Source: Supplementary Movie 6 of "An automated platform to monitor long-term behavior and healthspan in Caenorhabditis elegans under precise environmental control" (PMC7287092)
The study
The authors built HeALTH, an automated microfluidic system that houses single C. elegans in separate chambers with controlled temperature and flowing bacterial food, and films them repeatedly through adulthood under different genotypes, food levels and temperatures.

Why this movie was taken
It is one of three example worms (Movies 4-6) for the high food level. One wild-type (N2) hermaphrodite is in a circular chamber 1.5 mm in diameter, perfused with E. coli HB101 at OD600 10; C22 is added to prevent viable progeny. It was kept at 20 °C until Day 1 of adulthood and at 25 °C from Day 2. Greyscale images under red LED light, no fluorescent marker. The film joins short clips taken at successive ages, so time jumps between clips; the printed label gives the age (L4, then day of adulthood). Original recordings were 10 s at 14 frames per second; playback is at twice the speed. Many frames are duplicates. No scale bar.

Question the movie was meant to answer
How do the posture, size and movement of one worm at this food level compare at different ages?

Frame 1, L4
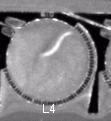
The animal is a single wild-type hermaphrodite at L4, the last larval stage, before egg laying begins. Its movement comes from four longitudinal strips of body-wall muscle, two dorsal and two ventral. Excitatory motor neurons contract one side while inhibitory ones relax the other, and bends travelling along the body push against the fluid. The pressurized body and elastic cuticle provide the springy skeleton these muscles work against. Meanwhile the pharynx pumps in the flowing HB101, which fuels growth and, in the adult, egg production; C22 prevents viable progeny, so the same individual can be followed.

The worm now holds a smooth, shallow S, with opposite curvature in its two halves, so dorsal and ventral muscles are probably active in alternation along its length. One frame cannot show whether that wave is moving, or which tapered end is the head. Along its curve the body spans roughly half the 1.5 mm chamber, about 0.7 mm, and it is slender, as expected for L4.

The experiment asks how this body and its motor output change with age on abundant food. In other studies, worms keep growing into early adulthood, then slow as muscle and neuromuscular function decline. The shift to 25 °C from Day 2 should accelerate ageing, so later changes will not reflect food alone.

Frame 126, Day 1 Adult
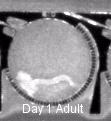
During the L4 clip the worm swims without pause. Its bends reverse between shallow S, arch and C shapes throughout, deepening into a tight C near the end, so dorsal and ventral muscle must be taking turns shortening. If the clip spans its full ten seconds, the rhythm is roughly 1.5–1.8 cycles per second, and only a little over half a wave fits on the body, as expected for swimming in thin fluid, where the wave is longer than the worm (PMC4277086). Meanwhile the animal drifts about 0.4 mm across the chamber. The beat is too fast for these frames to show which way the wave runs.

By Day 1 the same animal has grown. The body is clearly thicker, and the visible part alone roughly matches the full L4 length. Abundant HB101 probably fuelled this growth, with the maturing gonad and eggs adding girth.

One end of the adult merges with a bright mass by the chamber wall, absent at L4. This could be clumped bacteria, laid inviable eggs or both; the resolution cannot decide. The worm now holds several bends along its length, probably because the mass or wall gives it something to push against. This single adult pose cannot show whether it is feeding there, held, or slower.

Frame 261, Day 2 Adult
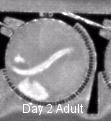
In the Day 1 clip the worm nearly stops travelling. Its bends stay in place along the body and the free end shifts only slightly, unlike the sweeping reversals at L4. The attached mass turns a little early on and then settles, nudged either by the hidden end of the worm or by the flow. Such stillness in a young adult is more likely a behavioural state than ageing. In other work, well-fed worms dwell or become quiescent, partly through insulin, TGF-β and cGMP signalling. Here it may be feeding within the clump, but pharyngeal pumping cannot be resolved, and being physically held remains possible.

By Day 2 the worm is free of the mass, which lies by the wall with a smaller separate piece nearby, so its Day 1 attachment was not permanent. Its full body now shows, about 1.1 mm along the curve, confirming substantial growth since L4. It holds a long, shallow S, but this single pose cannot show whether swimming has resumed.

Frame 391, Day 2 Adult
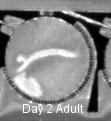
The worm is swimming again on Day 2, so its neuromuscular system can still drive alternating bends along the whole body. It beats through the entire clip, reversing between an open C, an S and an oppositely curved arch, so dorsal and ventral muscle must still be trading contraction and relaxation. Taking the clip as ten seconds, the rhythm is roughly 1.5–1.9 cycles per second, with a wave longer than the body, much as at L4. This favours reading the Day 1 stillness as a temporary state or a physical hold, not early decline. Warming to 25 °C could raise the rhythm, but no clear change from L4 can be shown within this uncertainty.

The bending produces little net travel: the body keeps nearly the same place and orientation, probably because its strokes largely cancel or the nearby wall and clump block it. One end repeatedly meets the small piece, then clears it, so it is not firmly attached. The large mass slides slightly along the wall, probably pushed by stirred or perfused fluid.

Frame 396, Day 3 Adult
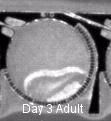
The worm has kept growing after reaching adulthood. By Day 3 its body measures roughly 1.3 mm along the curve, up from about 1.1 mm on Day 2, and its midbody looks somewhat thicker. Adult *C. elegans* adds no new body cells, so this growth probably comes from enlargement of existing cells, especially the hypodermis and intestine, with a stretching cuticle and a filled gonad adding girth. Plentiful HB101 and warmth probably support it, but one animal cannot separate food from temperature.

The body now carries a deep bend near one end and shallower, opposite bends further along, so its muscles can still hold several regional curvatures. A single pose after a day's gap cannot show whether it is swimming, crawling against the wall or resting.

The large mass now lies along a different stretch of wall, and the small piece is no longer distinct. Faint haze beside it may be dispersed bacteria or egg debris, so the clump has probably been moved or rebuilt by flow and the worm's activity.

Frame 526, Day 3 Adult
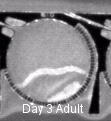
The worm is mostly resting in place on Day 3, with movement concentrated at one end. The deep bend there opens by steps, tightens slightly again late in the clip, then unfolds until the faint tapered tip reaches out to the wall. The rest of the body keeps nearly the same shallow bends, so no full swimming wave passes along it. The local change probably comes from muscle on the inner side relaxing while the opposite side shortens or the elastic cuticle recoils. It could be a head probing or a tail adjusting, since the tip's identity is unclear.

This resembles the Day 1 stillness, but here the worm does not visibly merge with the mass, which stays put. A physical hold by the clump is therefore not needed, and a well-fed dwelling or quiescent state becomes more likely, although wall contact may help steady the body. After the vigorous Day 2 swimming, one quiet clip does not establish motor decline.

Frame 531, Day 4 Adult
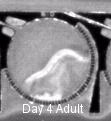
The worm's rapid growth appears to have levelled off by Day 4. Along its curve it still measures about 1.3 mm and its midbody is about as thick as on Day 3, whereas each earlier day added clear length. In other work, worms approach full size in the first days of adulthood and egg production then falls, so with food still abundant this plateau probably reflects age rather than shortage.

The body now holds one high arch flowing into a gentler opposite bend, and it keeps a smooth, firm outline with no sign of wasting. Muscle tone, internal pressure and cuticle stiffness therefore seem preserved, but a single pose after a day's gap cannot show how vigorously it moves.

The mass has moved along the wall and become ragged, and hazy strands rise from it toward the midbody. Flow or the worm's strokes probably pull loose bacteria, perhaps with inviable eggs, from the clump. No firm attachment is evident.

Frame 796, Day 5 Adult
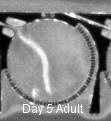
The worm undulates through the whole Day 4 clip. Bends start at the faint tapered end by the wall and travel to the opposite end, so motor circuits are passing alternating dorsal and ventral contraction along the body. Forward waves in *C. elegans* run head to tail, and this end also swings most, so it is probably the head. The rhythm, about 0.6 cycles per second, is slower than on Day 2, and more than one wave now fits on the body. In other work, mechanical resistance slows and shortens the wave in this way (PMC4277086). A 1.3 mm worm pressing on the wall of a 1.5 mm chamber would feel such resistance, so this crawling-like gait need not mean ageing.

On Day 5 the worm swims vigorously again. Its bends reverse throughout the clip at roughly 1.5–1.8 cycles per second, comparable to L4 and Day 2, and again are largest toward the faint end near the wall. Late on, the body swings round until that tip reaches a channel opening, and the beating continues. Neither the Day 3 rest nor the slower Day 4 gait was therefore lasting motor decline. The tip may be the head sampling inflowing food.

The body remains about 1.3 mm long, supporting a growth plateau. Only a small remnant of the large mass is left, probably because flow flushed the rest away; if it contained eggs, waning egg-laying could have slowed its replacement.

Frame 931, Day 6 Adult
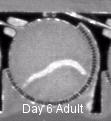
On Day 6 the worm is mostly holding its posture, and movement is again concentrated toward one end. The faint tapered end first swings toward the wall. The sharp bend behind it creeps away from that end to about a third of the way along the body and flattens as it goes, while the broad arch over the other half keeps its shape and the whole body slides only about 0.1 mm. No full wave crosses the body, so muscle is probably being adjusted regionally while internal pressure and cuticle hold the rest; flow or the push of the tip on the wall could account for the slide.

This is a sharp drop from the vigorous swimming of Day 5. Early loss of motor drive, which 25 °C would be expected to hasten, could contribute. However, such an abrupt change in one day, and the similar rest on Day 3 that was followed by movement on Day 4, make a well-fed quiescent bout at least as likely.

The body is still about 1.35 mm long and firm in outline, so growth has stopped without visible wasting. The clump remnant is gone, probably flushed out; its absence fits waning egg-laying but does not prove it.

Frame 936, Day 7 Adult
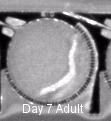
By Day 7 the worm shows no obvious muscle wasting or shrinkage. It is still 1.3–1.4 mm long, with a firm outline and similar girth, so the growth plateau persists. It has taken up a new position since Day 6, but the gap hides whether it swam there or was carried by flow.

The worm now holds a pronounced midbody bend, with a gentler opposite bend toward the faint tapered end, which lies near the wall. Muscle tone on the inner side of the bend may be holding it, though cuticle stiffness and wall contact could do so passively. The clip has only begun, and this pose cannot separate rest from reduced motor drive.

Hazy material now lies between the worm and the wall, so the Day 6 clearing was temporary. Settled HB101 is the likeliest source; unfertilized oocytes, which older hermaphrodites can lay after sperm run out, are another possibility.

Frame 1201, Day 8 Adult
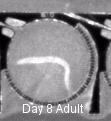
The worm now moves mainly one end while its trunk holds its shape, a pattern that continues on both days. On Day 7 the half leading to the faint tapered tip first straightens, then flexes toward the wall, while the opposite half barely shifts. On Day 8 the body keeps a fixed hooked bend as the same kind of tip swings out toward the wall, kinks slightly and partly returns.

Local motor circuits and muscle there therefore still work, but no wave spreads along the trunk. The Day 4 waves began at the fainter end, so this tip is probably the head and the movement could be foraging driven by its own motor neurons; the paler end would also fit a pharynx that scatters less light than the granule-filled gut, though a thin tail could look faint too.

Three subdued clips in a row, after the strong swimming of Day 5, make age-related loss of motor drive more likely, probably hastened by 25 °C, but rest remains possible without a stimulus test. Length, 1.3–1.4 mm, and girth are maintained. The haze is now more diffuse, probably dispersed bacteria.

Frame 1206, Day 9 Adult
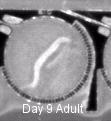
By Day 9 the worm still keeps its body intact, with a firm outline and no obvious wasting. Including the faint tip it measures about 1.3 mm along the curve, and its girth is close to that of Day 8, so the growth plateau persists.

It has exchanged the hooked bend for a nearly straight trunk that turns in opposite directions toward its two ends. Its muscles can therefore still hold opposing bends, although cuticle stiffness and internal pressure could maintain much of this shape passively. The body also lies differently across the chamber, but the day's gap hides whether it swam there or flow carried it. One pose therefore neither strengthens nor weakens the case for age-related motor decline. The faint tip again reaches close to the wall, and its identity is still unclear.

A pale strand now runs alongside the trunk, probably HB101 gathered by flow around a slow-moving body, though oocyte debris is possible.

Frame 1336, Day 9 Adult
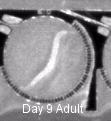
By Day 9 the worm still sends a bend part-way along its trunk, a step up from the end-only movements of Days 7 and 8. The bend forms near the faint tapered end, moves about a third of the way along the body in the first few seconds, then broadens and stalls. Behind it the tapered end flexes the opposite way, then straightens, while the trunk swings sideways. Alternating dorsal and ventral contraction, coordinated along the body by stretch feedback and neuronal coupling, probably drives this.

Forward waves in *C. elegans* run from head to tail, and the Day 4 waves also started at the faint end, so that end is the likely head. The animal gains little ground, and its far end shifts only slightly.

The motor circuit is therefore not lost at this age, but one slow, unfinished bend in about ten seconds, compared with steady beating on Days 2 and 5, fits declining drive, or a low-activity state. The pale strand disperses as the body swings toward it, so it is probably loose bacteria stirred by the worm and flow.

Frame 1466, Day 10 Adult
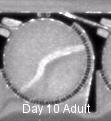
On Day 10 the worm stays almost completely still. Its S-shaped body, with both ends at or close to the wall, keeps the same bends throughout the clip. Even the end-only movements of Days 7 and 8 are absent, and no bend travels as on Day 9. This strengthens the case for declining motor drive, probably hastened by 25 °C, but quiescence remains possible and wall contact may help prop the body. Passive cuticle stiffness could hold the posture, so stillness alone cannot show whether the worm is alive.

The body keeps a firm outline, without obvious shrinkage. Counting both faint ends, it measures about 1.4 mm on Days 9 and 10, so my earlier 1.3 mm for Day 9 was slightly low. One half now looks uneven, with a brighter streak along one side, possibly granule-rich gut beside paler gonad or fluid. In other work, ageing hermaphrodites show gut atrophy, gonad degeneration and pooled yolk, but body rotation could also reveal such a streak.

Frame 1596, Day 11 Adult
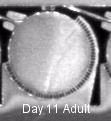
The worm again shows no active movement on Day 11, now lying in dense haze that fills the chamber on one side of it. What can be followed of its body, a bright stretch reaching the wall and a fainter line continuing toward the opposite wall, keeps one shallow curve throughout the clip. No bend travels, and neither end visibly probes, though small movements would be hard to see in this haze.

The haze is probably HB101 that has settled or been trapped by flow, with the body perhaps acting as a partial barrier. A worm that barely swims would stir and eat less of it, so the build-up fits falling motor drive but does not prove it; altered perfusion could do the same.

Since Day 10 the S has become a simpler arc in a new position. The worm may have moved there or been carried by flow, so this does not show whether it is alive. Its girth and internal texture cannot be judged, leaving the Day 10 hint of tissue ageing untested.

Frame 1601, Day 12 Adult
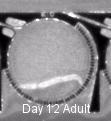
The worm's body is still intact on Day 12, with a firm outline now that the haze has largely cleared, but it looks shorter. The visible body measures about 1.2 mm along its curve, some 10–15% below the 1.3–1.4 mm held from Day 3 to Day 10, while its girth is similar. Shrinkage with age is possible; an end hidden against the wall, or faint ends lost in the image, could also explain it.

The worm now lies across the lower chamber in a long, shallow S, with one tapered end hooked sharply toward the wall. Muscle could have set this new posture, but flow, wall contact and passive stiffness could also produce it. One pose after a day's gap therefore shows neither recovered movement nor survival.

A dark break crosses the bright body about a quarter of the way from the unhooked end, with fainter unevenness elsewhere. This adds to the Day 10 hint of internal change, perhaps gonad or fluid displacing granule-rich gut, though a fold or body rotation is possible.

The clearing suggests that the Day 11 haze depended largely on flow or food delivery, so it was weak evidence of motor decline.

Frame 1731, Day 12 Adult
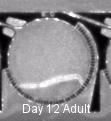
The worm makes no clear active movement during the Day 12 clip. Its long, shallow S and the sharp hook by the wall are held throughout, no bend travels along the trunk, and the slight differences at the hook are no larger than frame-to-frame variation. After the still Day 10 clip and the haze-limited Day 11 clip, this makes severe loss of motor drive more likely, probably hastened by 25 °C. Cuticle stiffness and wall contact could hold this shape without muscle work, so quiescence, near-paralysis and death all remain possible. The new posture since Day 11 does not decide between them, because flow could have moved the body.

The dark break in the trunk stays at the same place along the body, though its contrast varies, so it is probably a real internal gap or fold. A gap in granule-rich gut would fit age-related tissue change, but this resolution cannot confirm it.

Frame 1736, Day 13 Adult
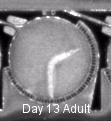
The worm has changed its body shape by Day 13, which makes a fully rigid, fixed body less likely. The end hook and shallow S of Day 12 have been replaced by one sharp midbody bend between two nearly straight arms. One end lies at or close to the wall and the other tapers into open fluid, so wall contact alone does not easily explain the bend. Muscle on the inner side of the angle may be holding it, but flow could have folded a limp body, and a stiffened cuticle could then keep the shape. Day 12 ended without movement and Day 13 has only begun, so survival stays undecided.

Visible length is about 1.2 mm, as on Day 12 and again 10–15% below the earlier plateau. One end is now in open fluid and cannot be hidden by the wall, so some real shortening becomes more likely. The distinct dark break is no longer seen; only a slight dimming lies nearer the tapered tip. This weakens my reading of a lasting gut gap and makes a fold or body rotation more likely.

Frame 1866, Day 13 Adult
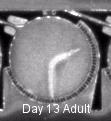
The worm stays still through the Day 13 clip, so its new posture has not led to any visible movement. The sharp midbody bend keeps its angle, no wave enters either arm, and the tapered tip does not probe although it lies in open fluid, where no wall props it. After the still clips of Days 10 and 12, this adds to the case for severe loss of motor drive or near-paralysis. Deep quiescence and death remain possible, because a few seconds without a stimulus test cannot separate them. The unchanging bend could be held by a stiff cuticle or by muscle that no longer relaxes, after flow or a brief active bout moved the body between clips.

Through the clip the fluid inside the bend darkens gradually, probably a pocket with fewer light-scattering bacteria as flow shifts around the body. It lies beside the midbody, not at either end, so feeding is an unlikely cause.

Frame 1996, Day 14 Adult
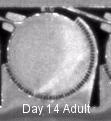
The worm shows no active movement on Day 14, but it has lost the Day 13 bend. It now appears as a faint, nearly straight band running from wall to wall, and it holds that line throughout the clip. No wave crosses the trunk and neither end visibly probes, although haze could hide small movements. The straightening makes the permanently stiff cuticle or locked muscle I suggested for Day 13 less likely. The body can still change shape, either by occasional muscle activity or by flow laying a limp body against the walls, so survival remains undecided.

Dense haze, probably HB101, ends fairly sharply along one side of the body, as if the worm acts as a partial dam. This resembles Day 11, and a worm that neither stirs nor eats much would let food collect, though perfusion could do the same. About 1.1 mm of body can be followed, but with blurred ends and girth this is not evidence of shrinkage.

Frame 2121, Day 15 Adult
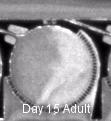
The worm again shows no clear active movement on Day 15, although its posture has changed since Day 14. The nearly straight band now appears to be a shallow bend: a bright stretch rises from the wall, then turns toward the opposite wall and fades into haze. That shape is held throughout the clip, with no travelling bend or clear probing, though the hidden half could conceal small motions. The new posture means the body is still pliable, but flow or occasional muscle activity could have reshaped it between clips, so survival remains undecided. Repeated stillness since Day 10 continues to favour severe loss of motor drive.

Dense haze, probably HB101, now lies on both sides of the hidden half, and its edge continues well beyond the body. My Day 14 idea of the worm as a partial dam therefore explains little of the pattern; perfusion probably sets most of it. Roughly 1.0–1.1 mm of body can be followed, but the blurred end makes shrinkage impossible to judge.

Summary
Opposing dorsal and ventral muscles bend this single worm against its pressurized body and elastic cuticle, and motor circuits coordinate the bends. At L4 the worm is slender, about 0.7 mm long, and swims with whole-body bends at roughly 1.5–1.8 cycles per second. It grows to 1.1–1.2 mm by Day 2 and 1.3–1.4 mm by Day 3, probably by cell enlargement on plentiful HB101. It keeps that length to Day 10, then measures about 1.2 mm on Days 12 and 13.

Movement is intermittent at first: nearly still on Day 1, swimming on Day 2, mostly resting on Day 3, a slower crawling-like wave (about 0.6 cycles per second) on Day 4, and vigorous swimming again on Day 5. The sharp drop comes on Day 6. On Days 6–8 movement is mainly at one end, and on Day 9 one slow bend creeps part-way along the trunk. From Day 10 to Day 15 no clear active movement appears within any clip, although posture changes between days. Declining motor drive, probably hastened by 25 °C, is the likeliest explanation, but quiescence or death cannot be excluded late on.

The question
The movie answers this partly. Size is clearest: the worm nearly doubles in length and thickens between L4 and Day 3, plateaus, and looks 10–15% shorter on Days 12–13, though hidden or faint ends could account for part of that. Posture shifts from constantly changing S and C shapes at L4 and Days 2, 4 and 5 to shapes held through a clip from Day 10, such as the Day 12 hook and the Day 13 midbody bend. Movement falls from whole-body undulation (last seen on Day 5) to local movement to stillness, but not steadily. Haze on Days 11, 14 and 15 hides size and small motions. Each clip is only about ten seconds, so rest and decline are hard to separate, and one worm cannot separate age, food and temperature.

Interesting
First, quiet clips on Days 1 and 3 alternate with active Days 2, 4 and 5. Worms in liquid are known to switch between swimming and quiescence, which *egl-4* promotes (PMC2834598). I am moderately sure of this for Day 3, less for Day 1, when the clump may have held the worm. Longer recordings with a touch or light stimulus, lower food and *egl-4* mutants would test it.

Second, the gait changes between Days 2, 4 and 5 from fast and long-waved, to slow with more than one wave on the body, to fast again. A body nearly as long as the chamber is wide may be pushed toward crawling by wall contact; the authors also describe a change from swimming to crawling-like movement as worms outgrow the chamber. Day 5 shows that size alone does not fix the gait. A wider chamber would test this. The Day 4 waves start at the faint end, so the one-ended movement of Days 6–8 is probably the head, and head control may outlast trunk drive; higher magnification and muscle calcium imaging could tell.

Third, posture changes between Days 10 and 15 although the clips are still. In the two other worms filmed at this food level, late motionless bodies kept nearly the same pose for two or three days, so flow alone need not rearrange a still worm. Rare active bouts are therefore a reasonable explanation here, at least to Day 13, but those bodies lay wall to wall and may have been wedged. Haze also appeared in both of them late, when the worms were still, so an animal that no longer stirs or eats may let food build up. This matters for scoring death: continuous filming, paused flow and a stimulus test would help.

